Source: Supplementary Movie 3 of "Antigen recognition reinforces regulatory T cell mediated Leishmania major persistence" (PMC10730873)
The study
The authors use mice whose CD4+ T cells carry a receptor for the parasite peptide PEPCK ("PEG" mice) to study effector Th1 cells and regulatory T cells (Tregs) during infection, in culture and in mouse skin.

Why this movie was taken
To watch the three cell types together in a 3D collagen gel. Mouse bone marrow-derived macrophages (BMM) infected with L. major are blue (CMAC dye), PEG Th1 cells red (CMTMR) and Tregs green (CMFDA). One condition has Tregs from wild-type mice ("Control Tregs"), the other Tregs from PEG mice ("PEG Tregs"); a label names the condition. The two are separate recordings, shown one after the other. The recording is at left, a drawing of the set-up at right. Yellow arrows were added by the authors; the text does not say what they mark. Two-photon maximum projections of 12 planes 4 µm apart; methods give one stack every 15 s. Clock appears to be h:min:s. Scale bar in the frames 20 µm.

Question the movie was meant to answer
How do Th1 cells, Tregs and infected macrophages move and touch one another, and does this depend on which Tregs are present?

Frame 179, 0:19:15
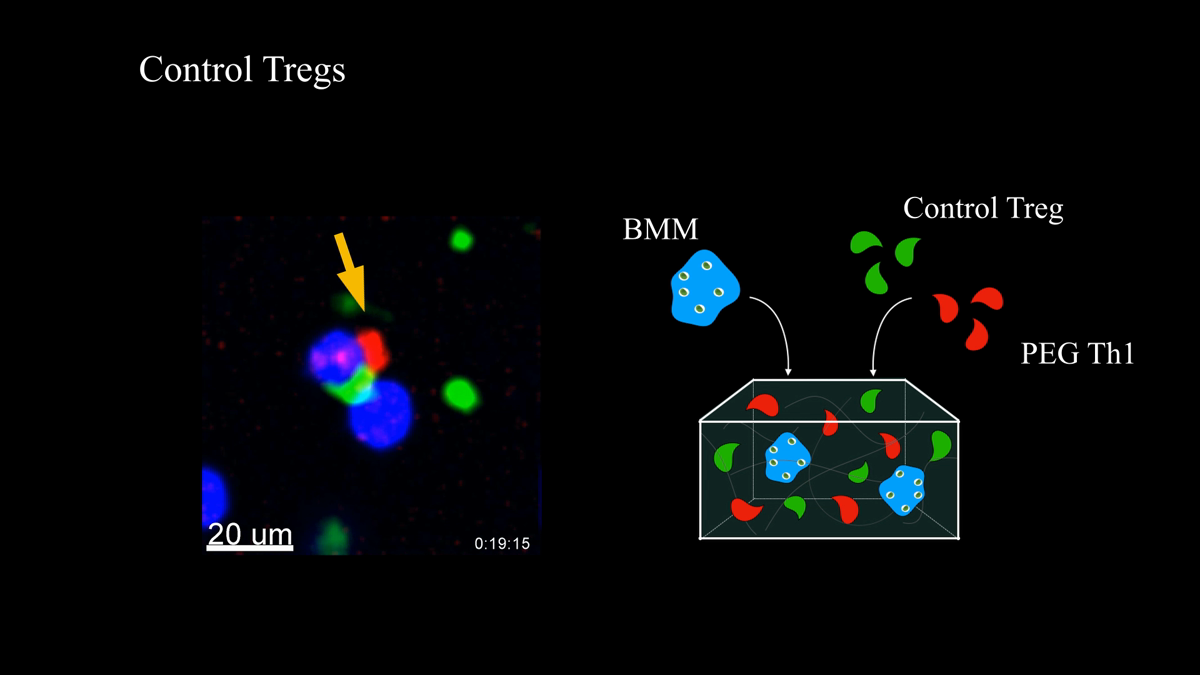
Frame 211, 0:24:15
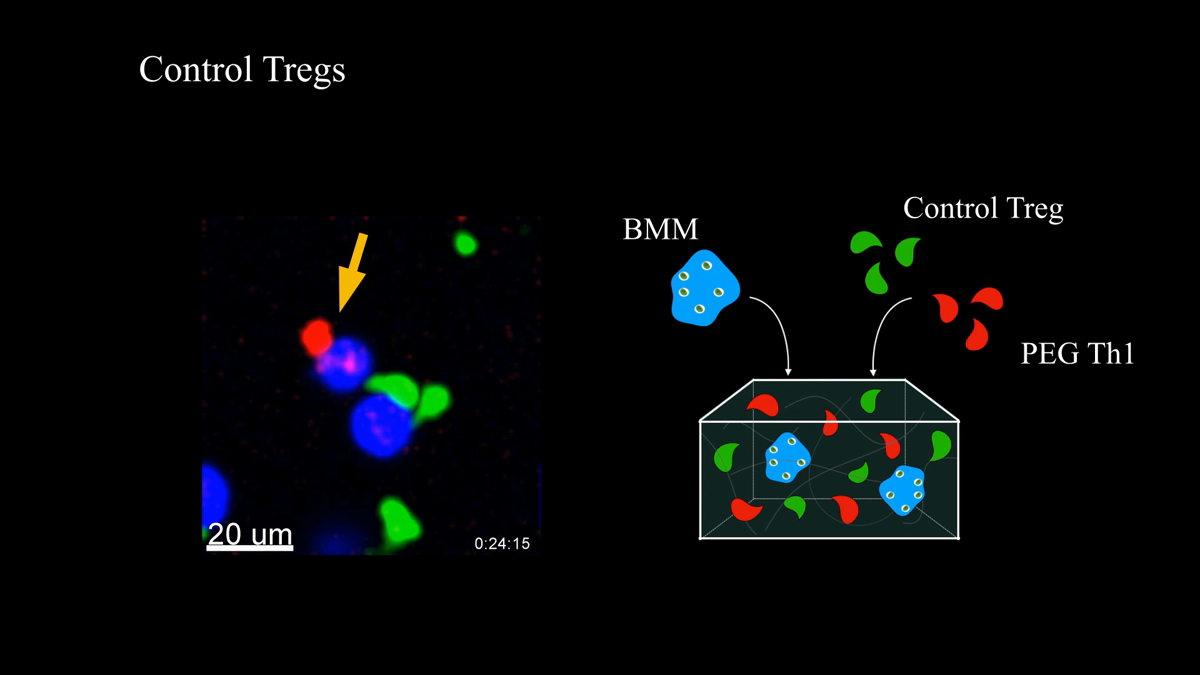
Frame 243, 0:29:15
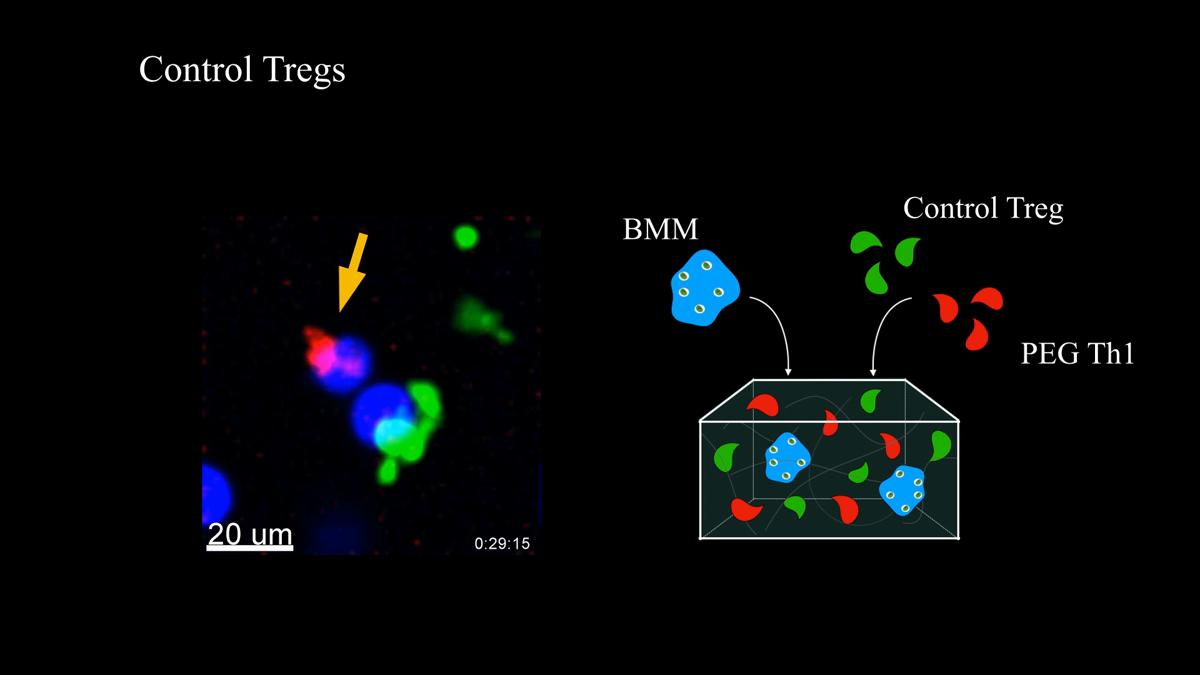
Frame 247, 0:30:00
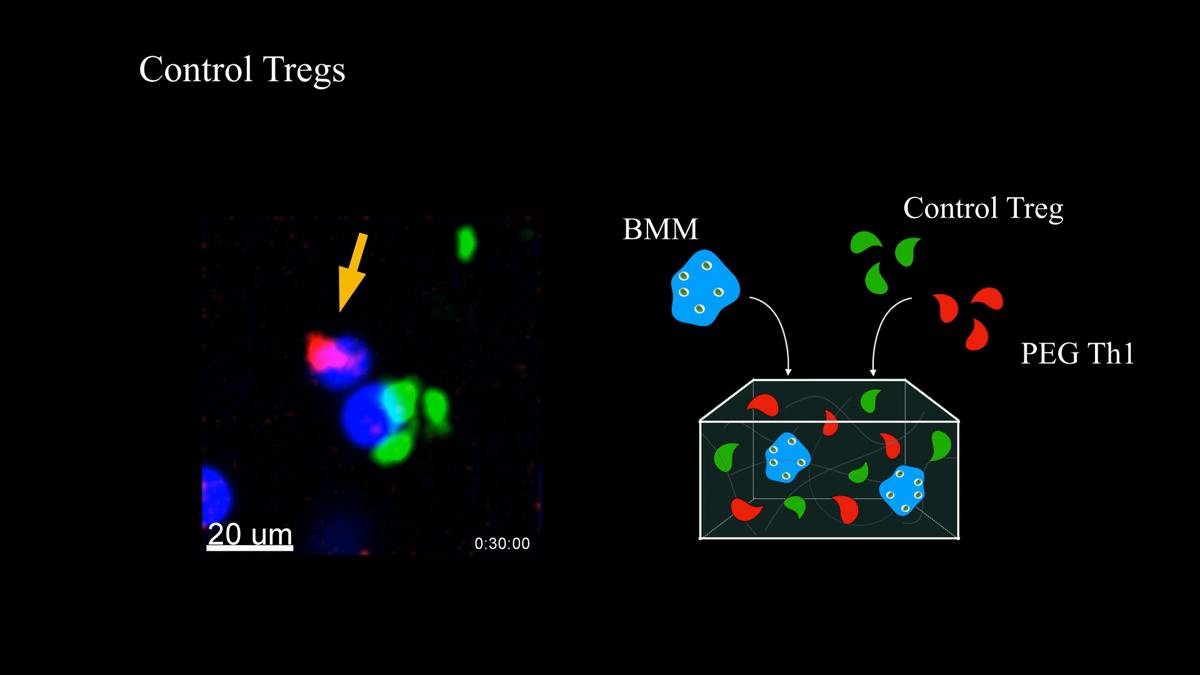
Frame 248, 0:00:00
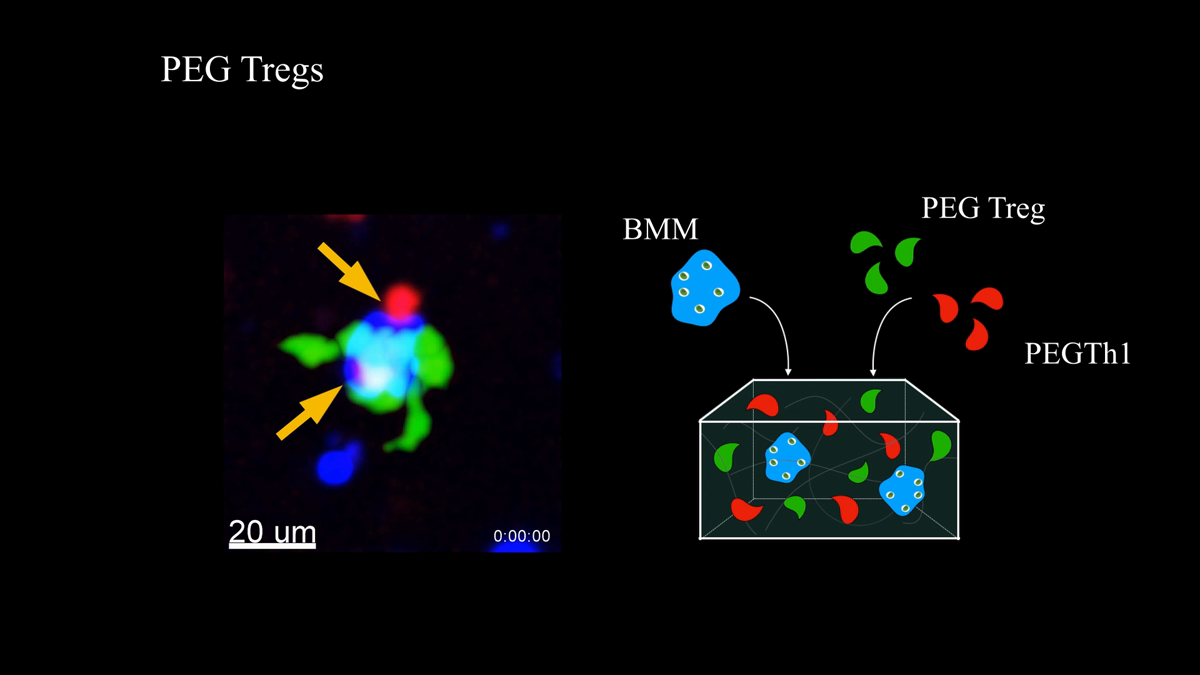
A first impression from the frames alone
Crawling T cells appear to wedge two macrophages apart, and the pair closes again once the cleft empties. The notes say both macrophages kept their size but never follow the distance between them. By eye on the contact sheets, their centres lie about 13 µm apart from 10:15 to 17:00. The distance rises to about 15 µm with the Th1 cell in the cleft at 18:00, and to about 17 µm with a Treg in it from 19:00 to 22:30. It is back near 14 µm by 27:00 to 30:00, after the Treg has moved onto the first macrophage's flank. These are rough readings, but the rise and fall follow occupancy of the cleft. T cells are known to push through tight gaps with actomyosin force. The inference is that even control T cells can move macrophages by a few micrometres in this gel and that the pair, or the gel around it, recoils. That would make active Treg wedging under the round Th1 cell in the PEG recording physically plausible, though not shown.

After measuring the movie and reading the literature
Two macrophages part while T cells pass between
In the one macrophage pair that could be followed, two touching infected macrophages moved about 5 µm further apart, as seen from above, while first a Th1 cell and then a regulatory T cell crawled through the crack between them, and most of that distance was lost again after the crack emptied.

Two infected macrophages lie side by side in the gel of the control-Treg recording, and a Treg and a PEG Th1 cell crawl over them. I followed the distance between the macrophages in all 80 stacks, because the first reader had judged it by eye. Depth data, comparison pairs, beads and inhibitors are not available, so what follows is one pair and two full passages.

The observation holds. With the crack empty the centres drew together to 12.3 µm. In the stacks in which the Th1 cell slid in, from 16:45, the distance began to climb, reaching 14.4 µm as that cell was leaving on the far side. The Treg, having crawled round the upper macrophage, entered behind it, and the distance rose to 17.5 µm within about 75 s. It stayed near 17 µm while the Treg filled the crack and fell to about 14 µm over some four minutes as the Treg withdrew. Reference objects did not share the motion along the axis.

How much is real parting? The stacks are flattened and the discs overlap at first, so swinging in depth could explain a rise to about 14 µm, including the whole Th1 phase. It cannot explain the Treg phase, where a clear gap of 3.4 to 5 µm holds a Treg 5-7 µm thick.

Who does the work? Seen: both large rises start at entry, and closing lags exit. Untested: that the T cells push, by what machinery, and whether closure is recoil. Evidence against must count: with the crack empty the distance once rose 1.65 µm in 30 s and once fell 1.7 µm, so the macrophages, or their depth, change unaided by about a third of the effect. Movie 2 helps little: a lone macrophage shifted about 3 µm around 1 of 3 T-cell contacts, and part of that preceded visible contact. No other recording shows a clean pair, and the extension to PEG Tregs is untested.

The paper shows this pair, Treg in the crack included, in Fig. 4E, but reports only T-cell contact times, speeds, confinement and clusters. Leukocytes that dilate a path which then relaxes are known from dendritic cells in gels and, in a preprint, neutrophils among epithelial cells. This is a measured example with different cells, not a new principle. Three-dimensional tracking of many pairs, with and without T cells, would decide it.

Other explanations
1. The pair swings from tilted to flat. For: early overlap of 2.2 µm; the Th1 phase ends near the touching distance. Against: cannot give a clear gap of 3.4 µm. Probably contributes about 2 µm of the 5.3 µm rise; as the whole cause 0.05.
2. The macrophages moved themselves and T cells filled the space. For: distance changes of 1.65 to 1.7 µm in both directions with the crack empty. Against: the two large rises start at the two entries, and the 5 µm size exceeds the unaided changes. 0.25.
3. T cells pull on the macrophages by adhesion instead of pushing outward. Not separable here; included under T-cell driven.
4. Stage drift, depth blur, bleaching, arrow overlay. Drift excluded along the axis; arrows masked; radii nearly constant during opening. Shrinkage of the upper disc from 6.4 to 6.1 µm makes the last 3 min uncertain. 0.05.

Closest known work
Nearest, opened in passages: PMC12307229. Dendritic cells push outward with a central actin pool, moving beads and collagen fibres, and the substrate relaxes as the nucleus leaves. Same: transient dilation and relaxation around a leukocyte. Differs: dendritic cells, and inert surroundings rather than two macrophages.
PMC12889812 (preprint, opened in passages): neutrophils in zebrafish skin displace epithelial cells to dilate a path, pull on them, and the cells relax after passage; it cites DOCK8-dependent outward pushing by T cells against matrix. Same: a leukocyte parts neighbouring cells. Differs: neutrophils and epithelium.
PMC3777879 (abstract only): activated T cells squeeze through endothelium using myosin IIA.
PMC5847236 (abstract only): model of ovarian cancer cells shoving other cells.
PMC10730873 is the source. Left as new: only the measured example, one pair of infected macrophages parted as a Th1 cell and a Treg pass.

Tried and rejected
Drift and repeated video frames were checked and rejected as causes. The Movie 2 infected clump could not be measured: blue bleeds with green and red and edges merge. The PEG half of this movie shows one covered blue mass that shrinks, no pair, so the reader's extension to Treg wedging under the PEG Th1 cell has no support here. Movie 2 step size (0.28 µm in contact, 0.18 µm without) was not used as proof because of slow drift and few contacts.

